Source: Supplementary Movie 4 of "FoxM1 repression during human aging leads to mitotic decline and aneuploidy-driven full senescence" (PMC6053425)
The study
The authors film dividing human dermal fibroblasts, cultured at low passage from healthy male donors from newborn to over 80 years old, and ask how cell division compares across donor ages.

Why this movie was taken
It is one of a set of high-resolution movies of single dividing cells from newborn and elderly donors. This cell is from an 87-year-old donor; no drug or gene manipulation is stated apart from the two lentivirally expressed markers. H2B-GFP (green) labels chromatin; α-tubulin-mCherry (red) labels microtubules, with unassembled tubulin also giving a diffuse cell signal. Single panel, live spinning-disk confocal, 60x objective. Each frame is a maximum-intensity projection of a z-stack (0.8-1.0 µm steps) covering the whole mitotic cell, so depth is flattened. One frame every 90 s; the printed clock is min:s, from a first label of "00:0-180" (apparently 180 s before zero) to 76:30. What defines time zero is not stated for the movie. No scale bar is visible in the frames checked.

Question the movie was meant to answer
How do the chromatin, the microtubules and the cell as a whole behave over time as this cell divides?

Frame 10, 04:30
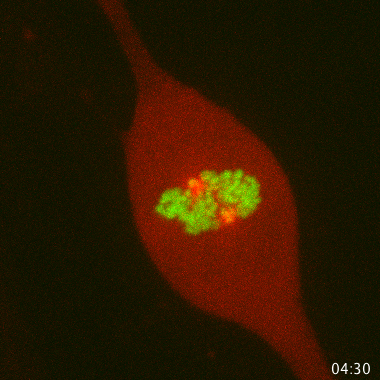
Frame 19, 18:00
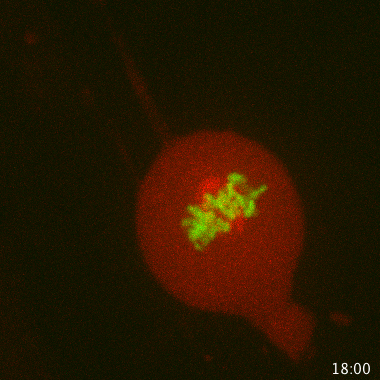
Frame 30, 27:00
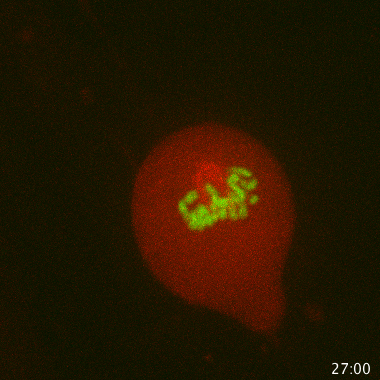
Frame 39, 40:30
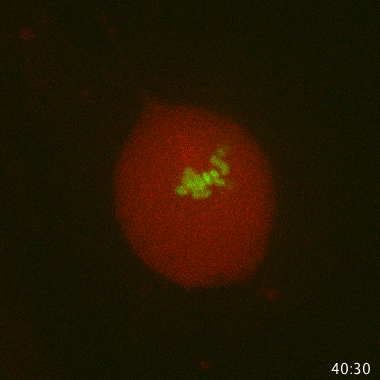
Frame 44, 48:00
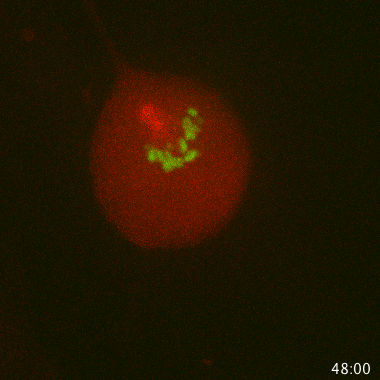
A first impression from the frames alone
Anchorage becomes one-sided at about the time the spindle leaves the substrate plane. Frames: after rounding starts, the cell keeps a thin process and a fainter second fibre on one side, and a thick tail on the other. The second fibre is hard to see after about 22:30-30:00 and the tail merges into the body by about 34:30. Afterwards the only obvious tether is the thin process. The far pole, on the tail side, is the one lost at 24:00-27:00. Established knowledge: in other adherent cells, retraction fibres bias cortical pulling on astral microtubules and help orient the spindle. Inference: losing the tail-side anchorage could free that pole to rise while the pole facing the remaining fibre stays low. Thin fibres without tubulin would be invisible, so the tether count is uncertain.

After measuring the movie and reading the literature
Tail loss does not explain the tilted spindle
In one dividing skin cell from an 87-year-old donor, the thick tail shrinks over the same minutes that the spindle pole on that side fades from view, but in another old-donor cell the tail-side pole was missing while the tail was still thick and returned as the tail shrank, so losing the tail is not shown to tilt the spindle.

First, what cannot be done: these movies are flattened and no tether was cut, so neither pole height nor cause can be tested here. The nearest available test, comparison with other cells, came out against the proposed cause.

The anatomy is right in this one cell. A thin process and a fainter fibre lie on one side and a thick tail on the other. The tail recedes from about 16:30 and is absorbed by 33-36 min. The tail-side pole dims from 18:00, reaching about half its partner's brightness or less by 27 min, by two measures. That order is compatible with the first reader's idea.

Other details are not. While that pole dims the tail is still broad, with spots and faint lines at its tip. The opposite process also fades beside the body, from 12.5 to 3.5 grey levels between 22:30 and 24:00, and is near background until 39:00, although fixed debris remains visible. Later the other pole also nearly vanishes, at 42-45 min, before returning. So 'one-sided anchorage with one lost pole' is too simple.

Other movies were the decisive check. In Movie 3 the tail-side pole is missing while a thick tail is present and comes into view as the tail is withdrawn: ratio 0.17-0.33 at 7:30-15:00, then 0.84-0.88 by 19:30-24:00. That is the reverse of the proposal. Movies 2 and 5, attached mainly on one side, keep both poles visible, at ratios of 0.77-1.00 over the usable frames, though Movie 2 has faint fibres on its other side. None of five movies repeats tail loss followed by loss of that pole.

Two of my own arguments weakened. Chromatin signal also falls by about half in cells that divide in plane, so early loss here says little; only the fall below 0.31 of the start, from 37:30, exceeds what they show. Pole brightness may change for reasons other than height.

The reading I keep is that tail withdrawal and spindle tilt overlap in time, in a stack too shallow for this cell. The authors told reviewers that a pole was often outside the stack, although Methods claim full coverage. The paper already reports this cell as mispositioned with asynchronous adherence and counts such spindles after FoxM1 changes. Adhesion-dependent tilt and retraction-guided spindle axes are established. What remains is a small lead: in two cells the tail-side pole is dim while the tail is thick.

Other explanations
A. Losing the tail-side anchor frees that pole to rise (first reader). For: the order of onsets just described; the pole facing the surviving process is the one finally in view at 46-58 min, and its return follows the cone's reappearance. Against: Movie 3 shows the reverse order (1 of 1 other cell with a transiently missing pole), Movies 2 and 5 keep both poles with mainly one-sided attachment (2 of 2), and here the tail was still present and the NW tether fading too. Faint fibres remain on Movie 2's other side, so that counterexample is imperfect. About 10%.
B. Intrinsic spindle-orientation fault (cortical or astral), tail irrelevant: compatible, untested. About 15%.
C. A thick, still-contracting tail itself accompanies a raised tail-side pole: dim tail-side pole while the tail is thick in 2 cells (this one and Movie 3), not in Movie 2 after 7:30. About 8%.
D. Only refocus or bleaching: cytoplasm falls 92 to 75 and debris stays, and the face-on set is real. About 2%.

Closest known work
Nearest opened: PMC4949487 (passages). Same: spindle tilt relative to the substrate depends on adhesion, with asymmetric attachment under the two halves. Differs: HeLa cells; stronger adhesion gives more tilt (9.7 against 5.5 degrees); focal adhesions under the body, not a lost tail.
PMC4910015 (opened passages): cell-edge retraction and retraction fibres direct the spindle axis through caveolin-1 and Gai1-LGN-NuMA; differs, the passages read do not treat tilt or loss of one side.
Abstract only: PMC4323648 and PMC5048754, PMC7521479, PMC4786777, PMC6597755: adhesion and cortical cues for spindle orientation.
Left as new: only the untested time order of tail and pole in single cells. My searches found no report of it, which is not proof of absence.

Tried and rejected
A check printed nothing and was replaced by a check. My first version called Movie 3 flat throughout; checks show a missing tail-side pole at 7:30-15:00, so that was corrected. I also first used early chromatin loss as evidence of lifting; the control movies show similar falls, so it is dropped before about 36 min. Second-fibre ridge score after 25:30 locks on the cell edge. Both poles dimming together at 9-15 min (126 and 119 to 83 and 71) is not tilt. Body fits at 25:30 and 60:00 are disturbed by captions. Automatic pole ratios in Movie 5 before frame 16 and in Movies 2 and 3 from anaphase onset are unreliable because the plate axis is not defined; Movie 5's later rows were cut from the printout. SE values near 23-26 after about 33 min are a floor, so late ratios in the main movie are not interpretable.

